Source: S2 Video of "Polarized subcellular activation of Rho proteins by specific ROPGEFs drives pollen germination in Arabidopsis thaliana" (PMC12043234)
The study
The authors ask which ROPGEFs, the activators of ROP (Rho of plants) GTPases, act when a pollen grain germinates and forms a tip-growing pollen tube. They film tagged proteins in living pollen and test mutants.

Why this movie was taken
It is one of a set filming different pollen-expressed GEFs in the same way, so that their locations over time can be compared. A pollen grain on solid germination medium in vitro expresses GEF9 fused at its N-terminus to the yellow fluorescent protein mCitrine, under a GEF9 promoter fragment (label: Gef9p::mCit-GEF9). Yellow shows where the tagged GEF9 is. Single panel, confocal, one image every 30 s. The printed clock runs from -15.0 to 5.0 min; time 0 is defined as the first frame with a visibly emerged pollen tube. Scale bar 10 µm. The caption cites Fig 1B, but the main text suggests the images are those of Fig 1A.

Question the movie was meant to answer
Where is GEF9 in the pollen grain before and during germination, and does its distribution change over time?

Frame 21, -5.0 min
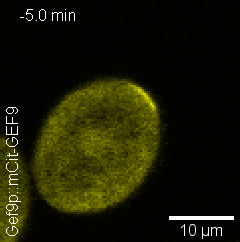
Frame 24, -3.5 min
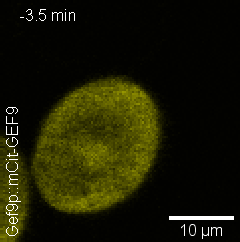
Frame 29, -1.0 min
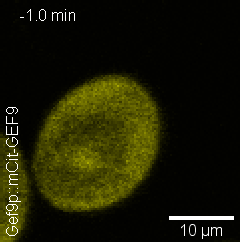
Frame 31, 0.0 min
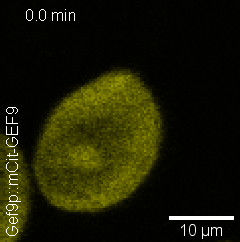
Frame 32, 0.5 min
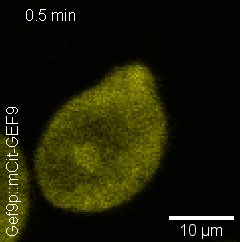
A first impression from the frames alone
The bulge emerges beside the GEF9 cap rather than centred on it. The cap lies on one shoulder of the exit end, while the bulge at 0 min is centred about 4 µm along the edge, with only partial overlap. The expected picture is that a polarity cap marks the exact outgrowth point. The ROP domain may drift after GEF9 leaves, or the weakest wall near the domain may decide where the cell yields (inference). The cap centre may also lie outside this optical plane.

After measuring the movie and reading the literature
GEF9 patch sits beside the later outgrowth
In this one pollen grain the bright GEF9 patch forms about 4 to 5 micrometres to one side of where the tube bulges out five minutes later, a sideways shift that the authors already describe and plot, and which they report in about half of grains.

What cannot be tested comes first: one optical plane cannot locate the patch centre in 3D, and no movie opened shows GEF9 together with active ROP or the wall. The cause of the offset is therefore inferred.

A pollen grain must choose one place from which to push out a tube, and activators of ROP GTPases gather at its edge beforehand. The simplest expectation is that the patch marks the exact exit. In this GEF9 grain (one of one) it does not. The cap is visible from -6.5 to -3.5 min, centred at 46-48° when strongest. The bulge at 0 min is centred at about 73°. The separation is about 5 µm along the edge, or about 4 µm by a cruder detector. The grain turned by no more than 0.7° in between, and the same fit finds no bulge before emergence.

Three results qualify this. The cap is near the end of the grain's long axis, so it is the bulge that starts to one side. After emergence the raw offset falls to about 2.5-3 µm, with an apparent 7-8° turn that may be partly shape change. And the bulge zone gains some GEF9 as the cap fades: 0.84 ± 0.06 before, 0.87-1.05 in frames 23-31.

Across five other movies, one grain each, a clear offset between brightest cap and bulge is seen in one (GEF8), tentatively in GEF9ΔN, and is small or unclear in three. A patch moving along the edge is seen in three of five: GEF8, GEF11 and GEF9ΔN. Fits for GEF11 and CRIB4 are poor because of touching neighbours, so no comparison between GEF9 and active ROP is made.

The best explanation is the laterally flexible, two-phase GEF accumulation that the authors describe. In this grain we see loss at one place and a weak gain at another, not continuous travel, so drift and re-formation are not separated.

The source paper reports this already: accumulations sometimes shifted laterally from the germination site, about 50% for GEF8, GEF9 and GEF11, within 5-10 µm. Fig 1A appears to show this grain, and Fig 1B plots its cap outside the germination-site box with a second accumulation inside. Figs 3, 4, S2 and S6 add no account of the shift. Mobile or re-forming GTPase patches are also known in mating yeast. The observation is real but not new; only this grain's measured angles are added.

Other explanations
In-plane rotation between -5 and 0 min: excluded as the cause (0.7° or less against 25-27°), about 0.02. Cap centre outside the plane or roll: cannot be excluded in one plane; a pure roll about the in-plane long axis would leave a cap near that axis end in place (inference), but other tilts remain; about 0.15 as contributor. Focus drift: central fluorescence moves, but outline residual is under 0.1 µm; about 0.05. Wall weakness choosing the exit: not testable without a wall stain; the paper says apertures do not predetermine the site; about 0.1 as contributor. Unrelated transient cap: unlikely, since the paper finds both sites always near each other; about 0.03.

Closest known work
PMC12043234 (source, opened) is the nearest: same observation, apparently the same grain, same explanation. Left as new: only the numbers for this grain (angles, arc, registration check). PMC4404733 (opened at passages): live imaging of Arabidopsis pollen polarization and growth-site selection with ARO1 and F-actin, including second growth sites; no GEF caps, and no cap-bulge offset in the passages read. PMC6070293 (opened at passages): in mating yeast, Cdc42/Ras1 patches disappear and re-form, or move along the cortex, before stabilising; similar kind of behaviour, other organism and cue.

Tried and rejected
Rotation and translation as the cause: rejected by three-threshold contour fits (a check crashed on the touching neighbour). Duplicate frames and clipping: not found. Continuous drift of the GEF9 cap to the bulge: not found. Weak GEF9 at the bulge zone before emergence: found, but small and diffuse. Registered offsets in the other five movies: usable for GEF8 (residual 0.4-0.75 µm with the bulge present) and GEF9ΔN (0.06-0.07 µm); mixed for GEF12-GEF9C (0.3-1.7 µm); poor for GEF11 (1.2-2.4 µm) and CRIB4 (1.1-1.4 µm, fitted rotations of 2-18°) because neighbours touch. The claim that three of five movies repeat the offset was narrowed to one clear case. The contrast between active ROP and GEF9 was dropped.

